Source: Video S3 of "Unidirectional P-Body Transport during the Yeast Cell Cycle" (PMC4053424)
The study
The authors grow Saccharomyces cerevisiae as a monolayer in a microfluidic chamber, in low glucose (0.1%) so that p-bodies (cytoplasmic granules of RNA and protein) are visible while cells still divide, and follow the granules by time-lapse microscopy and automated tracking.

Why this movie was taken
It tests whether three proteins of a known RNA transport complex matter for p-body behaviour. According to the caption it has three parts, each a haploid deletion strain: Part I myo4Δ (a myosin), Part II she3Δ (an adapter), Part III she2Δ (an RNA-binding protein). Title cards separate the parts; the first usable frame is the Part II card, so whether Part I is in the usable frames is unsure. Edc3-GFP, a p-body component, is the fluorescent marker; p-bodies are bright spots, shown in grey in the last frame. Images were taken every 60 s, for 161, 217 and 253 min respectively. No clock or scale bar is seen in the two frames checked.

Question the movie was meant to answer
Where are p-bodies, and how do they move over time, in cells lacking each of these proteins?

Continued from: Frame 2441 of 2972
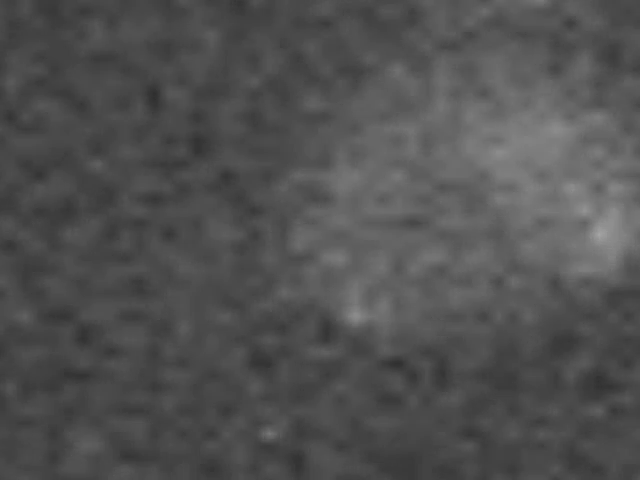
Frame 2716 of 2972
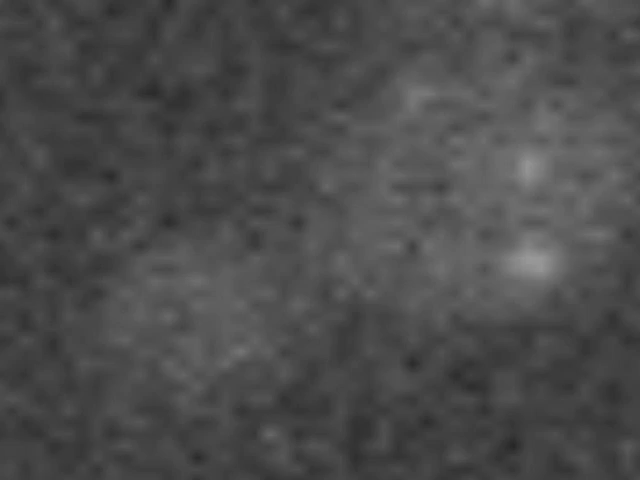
The she2Δ cell is now probably budding, and its brighter p-body stays on or beyond the mother's midline, away from the bud, for most of about an hour. A faint patch of soluble Edc3-GFP beside one pole becomes clear within about ten minutes and grows into a lobe over half the mother's length, so growth and cytoplasmic filling continue without She2. A neighbouring cell coming into view is less likely. Weak concentrations appear in the lobe, but none persists as a clear p-body.

The fainter granule behaves differently. While the bud emerges it sits for roughly fifteen to twenty minutes on a flank, around the midline and partly within the bud-facing half, and then moves to the far end. Both granules thus end up away from the neck. Neither makes a lasting approach to it, as expected if She2-bound RNA links p-bodies to Myo4-She3; chance or unseen organelles could also keep them away.

The bright granule reappeared within a minute or two of my last note, favouring defocus over disassembly. Both granules later fade into the haze for several minutes and return, and a dimmer spot then appears mid-cell: movement in depth, splitting or partial loss are all possible.

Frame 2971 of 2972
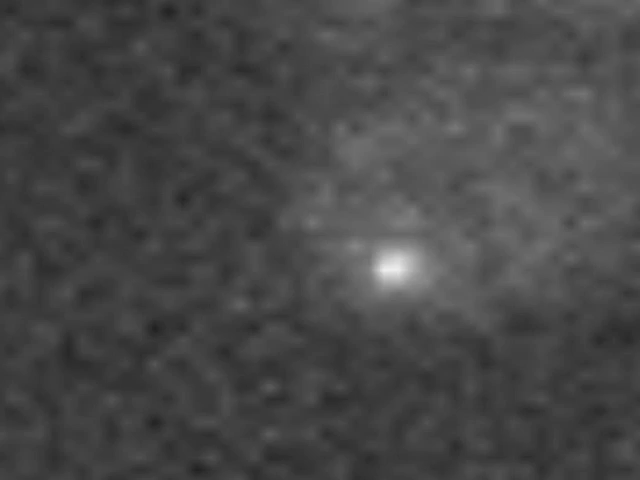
The two p-bodies of the she2Δ mother reach her bud-facing half and most likely merge there, without visibly entering the daughter. The granules first draw together at the far end. About ten minutes later, weak spots lie near the daughter-facing pole, followed by two clear granules on the nearby flank. These close steadily on each other over about four minutes, touch, and are replaced by a single compact granule that persists for about 17 minutes to the end. The new granule at first carries about one and a half times the Edc3-GFP signal of either partner, so simple loss of one from focus is unlikely. Edc3's self-association could drive such coalescence, although one granule lying behind the other is not excluded.

Without She2, p-bodies can therefore reach this half and stay for about half an hour, so proximity to the bud alone does not show motor transport.

The daughter shifts suddenly, then slides away from the mother and out of view within about six minutes, so she had separated. She carries soluble Edc3-GFP and at most a faint, brief spot. Her apparent lack of a persistent granule fits a need for She2, but one pair without wild type alongside cannot prove it.

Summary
Budding yeast cells concentrate untranslated mRNA, decapping proteins and Edc3 into p-bodies, which low glucose favours by slowing translation. In other work, She2, She3 and Myo4 carry selected mRNAs along actin into the bud. The notes follow the she3Δ and she2Δ parts; the file also opens with myo4Δ cells (frames 91–776). Elapsed times are estimated from each part's length.

The myo4Δ cells keep bright p-bodies. A bud visible by about 60 min holds a compact granule of its own from about 105 min to the end (541–776), although no crossing is identified.

The she3Δ mother has a p-body at the start (871). Her bud emerges at about 20 min, stops growing by about 135 min (near 1441) and then probably divides from her. Her bright granule wanders to the bud-facing pole and away again until 217 min (1796). The daughter contains soluble Edc3-GFP and, late on, a probable small p-body (1691–1796). A faint lobe beside the mother's daughter-facing end is probably a second bud (1721–1796).

The she2Δ cell also has a p-body at the start (1891) and several by about 130 min (2441). A bud emerges soon after and is large by about 190 min (2716). Two granules later reach the mother's bud-facing half and most likely merge (2876–2896). The daughter slides away (2906–2926), and one compact granule remains at 253 min (2971).

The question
The movie answers this partly. Without She3 or She2, p-bodies lie mainly in the mother, at her cortex or interior. They move irregularly, reverse, and are never clearly seen crossing into a bud. Frames 871–1796 show this for she3Δ, including repeated approaches and retreats (936–1051, 1201–1441). Frames 1891–2971 show it for she2Δ, though only about 2450–2926 include a bud or daughter. By contrast, in the study's wild-type diploid movie (Video S2) a granule waits about 12 min at a bud site, enters the small bud and is in it in every sampled view for the next 70 min. This fits loss of bud-directed transport, while p-body formation needs none of the three proteins. It cannot prove that role: there is one pair per strain here, the wild-type pair is diploid, and cell outlines and one-minute sampling are limiting. In myo4Δ, one bud has a granule, so losing the motor does not keep every bud granule-free; whether that granule crossed or formed there is not shown.

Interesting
1. The she3Δ granule lingers at the bud site as the bud emerges, in 15 of 22 sampled images (936–1041) for about 15% of the cell's area, yet leaves without entering. She3 may matter for entering or staying in the bud rather than for reaching its site. Confidence is low, because this is one bud and slow wandering can mimic dwelling. Scoring many bud emergences with a bud-site marker, in wild type and each deletion, would test it.

2. The she3Δ daughter (1691–1796) and a myo4Δ bud (541–776) hold granules although no crossing was seen. The myo4Δ bud's granule starts weak and becomes clearer over about 20 min, as local assembly from inherited Edc3 and mRNA would predict. Confidence is moderate that the granules are real and low for the mechanism, since focus could also change. Photoconverting Edc3 in the mother's granule and imaging in 3D would separate inheritance from new assembly.

3. Two she2Δ p-bodies close steadily and become one compact spot carrying about one and a half times either partner's signal at first (2876–2916). Coalescence could leave fewer, larger granules, which pass a narrow neck less easily. Confidence is moderate, because overlap in depth is not excluded. Rapid z-stacks measuring summed Edc3-GFP intensity, compared with an Edc3 self-association mutant carrying another p-body marker, would test it.

